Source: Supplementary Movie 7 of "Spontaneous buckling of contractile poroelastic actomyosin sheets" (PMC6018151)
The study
The authors build thin sheets of cytoskeletal gel from purified proteins, with no cells. Rabbit skeletal muscle actin is polymerized with the cross-linker fascin and clusters of myosin II motors, with ATP supplied. A small drop sits between two non-stick coated glass surfaces, free of the chamber's side walls. They ask how the motors affect the sheet and the fluid inside it, and what kind of material it is.

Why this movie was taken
To follow the gel and the surrounding fluid together. Beads 2.3 µm in diameter, treated to reduce sticking to actin, were added as flow tracers. Left panel: actin (Alexa-Fluor 488). Right panel: Nile red beads in the same field. Top view, epifluorescence, low magnification, grey scale; chamber height 140 µm. The printed clock runs from 01:09.131 to 02:01.355 (read as min:s; its zero point is not stated), about 1.5 s per frame over 36 frames. Scale bar 495 µm.

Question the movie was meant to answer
How do the gel and the beads in the fluid each move over time, and how do their movements compare?

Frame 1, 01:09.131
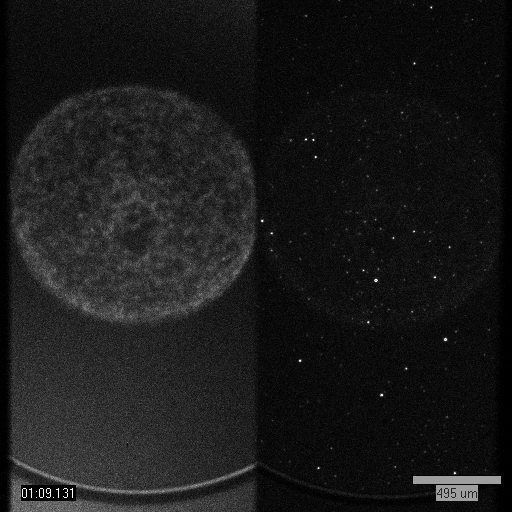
This is a cell-free contractile gel: actin filaments bundled by fascin into an elastic, porous network, with water and unbound protein filling the pores. Myosin II clusters hydrolyse ATP and pull neighbouring filaments past one another. Because fascin links the filaments together, these local pulls add up to network-wide tension, and with no side wall to hold it the sheet can shrink. In other contracting actomyosin gels the network moves through its own fluid against drag set by its permeability [PMC7173961]. The beads test this here: if loose beads move with the actin, gel and fluid travel together; if they move outward as the actin moves inward, solvent is draining through the network. Beads of this size may also be caught in the mesh, and those would report only the gel.

The gel has probably already contracted. Its actin forms a distinct disc about 1.35 mm across, roughly ten times wider than the chamber is high, and on one side its edge lies nearly 1 mm inside the curved line that is probably the drop's boundary. Actin is denser along the rim, as expected if the free edge compacts first, while the interior remains a coarse, patchy mesh with a sparse patch off-centre, toward the drop boundary. The rim looks strongest on that same side, but the surrounding fluid is also brighter there, so uneven illumination probably accounts for the asymmetry. Beads lie both over the disc and in the surrounding fluid, although this top view cannot tell beads within the sheet from those above or below it. One frame gives no velocities.

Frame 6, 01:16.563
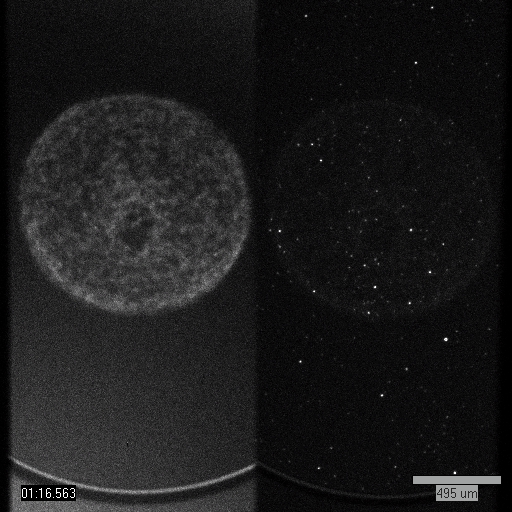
Myosin is actively pulling the sheet inward: the disc's diameter falls by roughly 7% in 7.4 s, with its free edge retreating at about 6 µm/s. The mesh is also becoming denser as a whole, and its coarse pattern, including the sparse patch near the centre, survives, so the cross-linked network mostly compacts rather than visibly rearranging.

Most beads within the disc's outline ride with the network, shifting inward in proportion to their distance from the centre, as expected if contraction is close to uniform. They are probably caught in the mesh. A few do the opposite. The brightest bead, roughly midway between the centre and the rim facing the drop boundary, at first nearly holds its place while the mesh slides inward past it, then moves about 40 µm outward. Another crosses the sparse patch and continues toward the same rim, about 160 µm in all.

Beyond the rim, several beads within about 150 µm shift 10–20 µm outward, those farther off hardly move, and a few beside the flanks are drawn inward. Loose beads therefore show fluid moving outward against the contracting mesh, as expected if solvent drains from it. Depth is unseen, so flow above or below the sheet could contribute.

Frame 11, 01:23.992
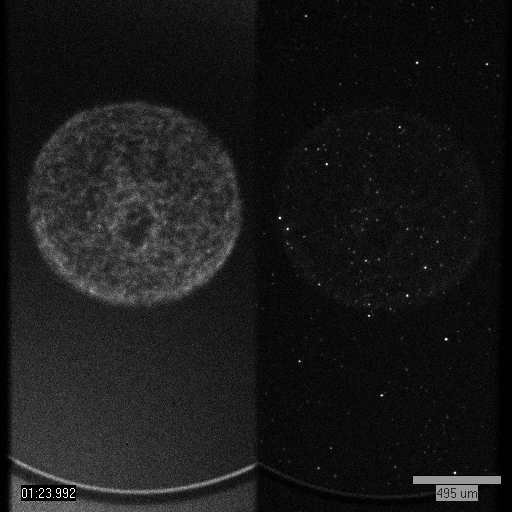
Myosin keeps contracting the sheet without slowing: its diameter falls about 7% in 7.4 s, from roughly 1.27 to 1.18 mm, and the rim retreats steadily at about 6 µm/s. Most beads within the outline follow a graded inward motion: those at the rim keep pace with it, and those partway in move proportionally less. The sparse patch and surrounding mesh also draw together without tearing. This fits motors pulling throughout a connected network, rather than only at its edge.

Loose beads now leave the gel. The brightest one runs about 160 µm outward, briefly at more than 50 µm/s, passes through the retreating rim on the side facing the drop boundary, and slows almost to a stop just outside it. The bead that crossed the sparse patch, now fainter but probably the same one, runs nearly 300 µm to the same rim at about 40 µm/s. Both go several times faster than the mesh and against it, so fluid is being driven out, perhaps along an easy path from the patch to the nearest edge.

Outside, a few beads near the rim move 10–30 µm outward, while distant ones stay within a few micrometres. The distant ones wander less than free beads of this size should in water, so many are probably held at or near the glass and say little about the fluid.

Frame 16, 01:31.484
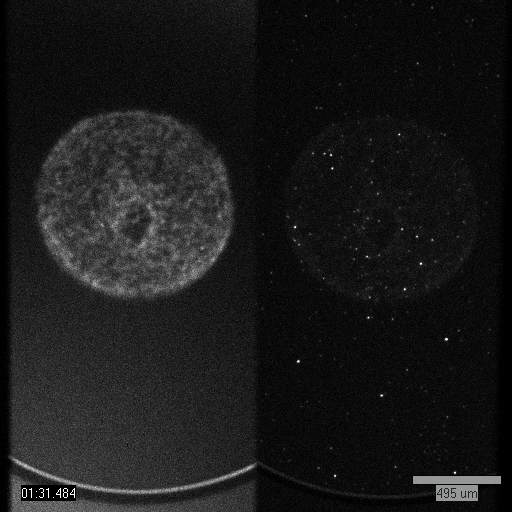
Myosin keeps the whole network contracting at nearly constant speed: the sheet narrows about 7–8% in 7.5 s, from roughly 1.18 to 1.09 mm, with the rim still retreating at about 6 µm/s. The motors therefore show no sign yet of stalling against the densifying, increasingly resistant mesh. Near the centre, the actin-poor patch is now a sharper gap with a denser border. It narrows by about 7%, in step with the disc, as a hole in a uniformly shrinking sheet should.

Beads now separate gel from fluid directly. On the side facing the drop boundary, a rim bead rides inward with the actin by about 40 µm, while the bright bead that has left the gel drifts about 10 µm farther out. The second loose bead now clears the rim beside it and travels nearly 50 µm outward, and fainter beads elsewhere along the rim move out by 25–35 µm. All of this opposes the actin's motion, so fluid is still leaving the gel.

Beyond the flanks, in contrast, some beads are drawn 20–45 µm inward. Because the fluid is incompressible and actin fills little of the volume, outflow in one place must be balanced by inflow in another, so this may be return flow, though faint strands of gel pulling these beads would look similar.

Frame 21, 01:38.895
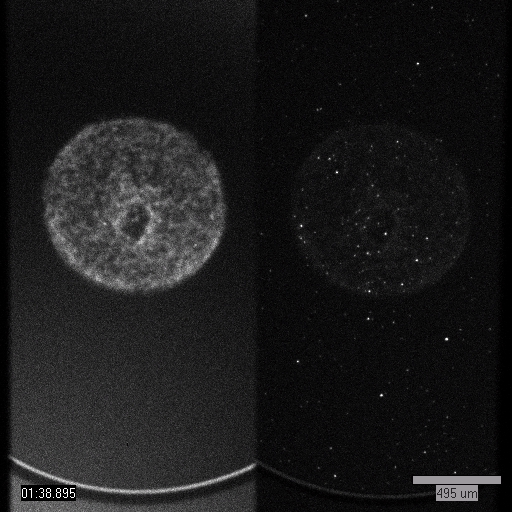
Myosin is still shortening the whole network: the disc narrows about 7%, from roughly 1.09 to 1.01 mm across, with its rim retreating at 5–6 µm/s, perhaps slightly slower than before. The central gap narrows by the same fraction, so it shrinks with the sheet. Its border gains actin faster than its interior and the mesh partway out, so the gap stands out more although its inside does not empty.

Not every bead within the outline reports the network. One speeds up from the gap's border and runs about 95 µm into the gap, several times faster than nearby mesh moves. It is probably loose and carried by fluid, in the gap or above or below the sheet, so liquid seems to flow locally into this opening.

A rim bead moves in about 30 µm while the bright bead outside it shifts about 6 µm outward, and other beads that lie just beyond the rim on this side move out by 10–40 µm. The drop boundary and distant beads do not shift, so this is not drift of the whole field, and the disc's centre moves only about 5 µm toward the boundary. Beads off the flanks are still drawn inward, one by nearly 40 µm. Fluid therefore continues to leave around the rim while some is perhaps pulled in at the sides.

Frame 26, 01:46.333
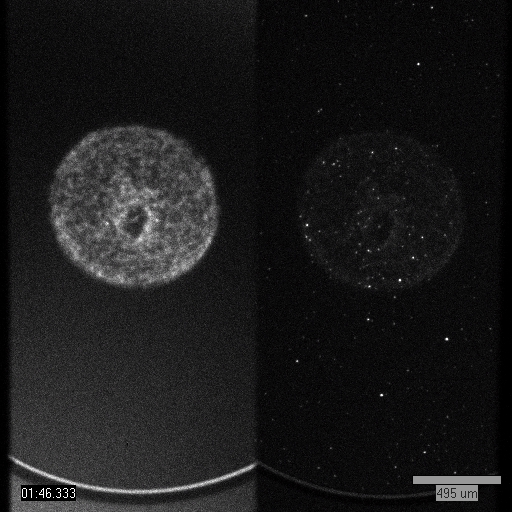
Myosin keeps contracting the sheet: its diameter falls about 7–8% in 7.4 s, from roughly 1.01 to 0.94 mm. The rim now retreats at about 5 µm/s, slightly slower than at first, yet the fractional shortening rate has stayed near 1% per second. That is expected if every region contracts at a similar rate, so that a smaller sheet has a slower edge. The motors therefore still show no clear sign of stalling as the mesh densifies. The central gap narrows by about 9%, at least in step with the disc, while its border goes on compacting.

The bead that ran into the gap is now expelled. It leaves on the side toward the drop boundary, covering about 180 µm between two frames, more than 100 µm/s; a fainter spot, probably the same bead, then slows through the mesh and emerges beyond the rim. This is the third loose bead to take nearly this route, so the gap probably opens onto an easy path for fluid leaving the gel, within the sheet or along its face.

Beads near the rim ride about 30 µm inward with the actin, while those partway in move less. Just outside, several beads that have cleared the edge move about 10–20 µm outward, and distant ones hardly move, so the gel still contracts against an outward flow near its rim.

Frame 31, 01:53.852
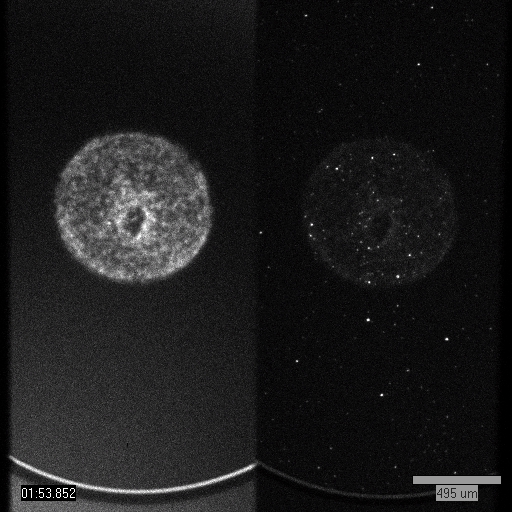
Myosin keeps contracting the whole sheet at an unchanged fractional rate: its diameter falls about 7% in 7.5 s, from roughly 0.94 to 0.87 mm, still near 1% per second, while the smaller rim slows to about 4.5 µm/s. The sheet now covers less than half of its first recorded area, so the actin network is much denser, yet motor stress still shows no sign of being outweighed by network resistance or pore drag. Its thickness is unseen, so neither density nor expelled volume can be calculated.

Beads near the rim ride 20–35 µm inward with the actin, and those partway in move less, again as expected for nearly uniform contraction. Loose beads still go the other way. The one just expelled beyond the rim moves nearly 50 µm farther out, slowing steadily, and another that has just crossed the edge on the same side moves almost 40 µm. The bright bead that left the gel first now stays nearly put. Outflow therefore persists close to the rim, and beads lose their speed as the edge withdraws from them.

The central gap narrows by about 9–10%, slightly more than the disc, and the mesh nearest the centre also shortens slightly more than that at the rim. Actin around the gap is now the densest in the sheet, especially on the side away from the drop boundary.

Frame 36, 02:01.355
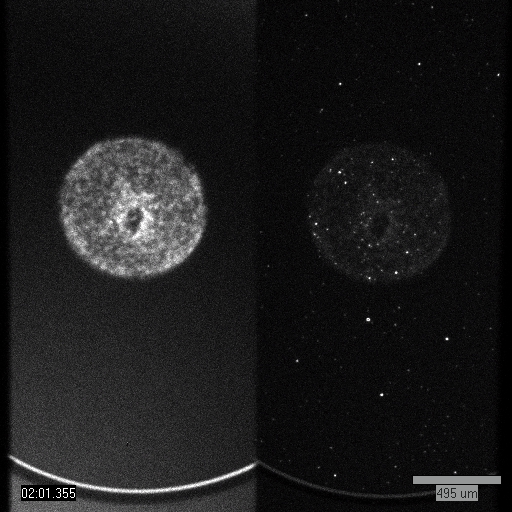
Myosin keeps shortening the whole connected network through the last frame: the sheet's diameter falls about 7% in 7.5 s, from roughly 0.87 to 0.81 mm, and its rim retreats at about 4 µm/s. The fractional rate, just under 1% per second, may be dipping slightly as compacted actin and pore drag resist the motors, but the difference is close to measurement error. The sheet now covers little more than a third of its first recorded area. The central gap persists but narrows by about 11%, faster than the disc, inside its dense border. Mesh near the centre likewise shortens by about 10%, so contraction is no longer quite uniform.

Beads near the rim ride 20–30 µm inward with the actin, and those partway in move less, about 15–20 µm. The bright beads outside stay put, and the disc's centre hardly shifts, so shared drift does not explain this contrast. Two of the beads most recently freed from the gel still move about 10–17 µm outward, more slowly than when they crossed the rim, while those released earlier have almost stopped. Overall, the gel contracts inward while loose beads are carried out through and past its rim, as expected if solvent drains from its pores; the fluid farther away moves little.

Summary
Fascin links actin filaments into a porous elastic network, and ATP-driven myosin clusters slide the filaments, so local pulls add up to tension across the sheet. With no side wall anchoring it, the gel shrinks through its fluid. It is already a compact disc at 01:09, about 1.35 mm across, and falls to about 1.18 mm at 01:24, 1.01 mm at 01:39, 0.94 mm at 01:46 and 0.81 mm at 02:01, when it covers little more than a third of its first area. The rim slows from about 6 to 4 µm/s, but fractional shortening stays near 1% per second, so the motors are not clearly stalling. Actin brightens while its summed signal stays within about 5%, as expected if the same actin is concentrated, and the coarse mesh pattern persists. A sparse patch becomes a gap with a dense border and shrinks from about 180 to 110 µm, in step with the disc and slightly faster at the end. Meanwhile loose beads leave the gel through its retreating rim.

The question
Gel and loose beads move in opposite directions. Most beads in the outline are caught in the mesh and shift inward in proportion to their distance from the centre; from 01:09 to 02:01 those near the rim travel about 250–285 µm and end at about 0.6 of their original radius, matching the disc. A minority move outward. Three run from mid-sheet or the central gap to the rim facing the drop boundary, at tens of micrometres per second and once above 100 µm/s; they cross it and then slow. At least ten beads cross or emerge at the rim during the movie and move roughly 10–90 µm outward before stopping. This is direct evidence that fluid moves out relative to the gel, as in a poroelastic material. Beads well outside move only about 0–30 µm, and many are probably held at or near the glass. Depth is unseen, so flow through the pores cannot be separated from flow above or below the sheet.

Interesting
First, the sheet contracts almost uniformly, with no clear slowing despite much denser actin. Motor stress may rise with density and offset growing pore drag. I am fairly sure of the kinetics, unsure of the cause. Varying myosin, fascin and sheet size, and following contraction to its end, would test it.

Second, actin ends up densest around the central gap, where its signal rises about 3.5-fold against two- to threefold at the rim. The mesh there also shortens most, to about 0.53 of its size against 0.58 near the rim, which fits the extra density. The early rim asymmetry toward the drop boundary is probably uneven illumination. The pattern is clear, the cause is not. Confocal sections and deliberately made holes would help.

Third, outflow is local and bursty. The three fastest beads leave by nearly one route, from the off-centre gap region to the nearest rim, while several beads off the flanks are drawn inward. The gap may feed a low-resistance channel, with return flow at the sides balancing it; I am sure of the motions, much less of the path. Three-dimensional tracking with smaller tracers, plus a myosin-free control, would test it.

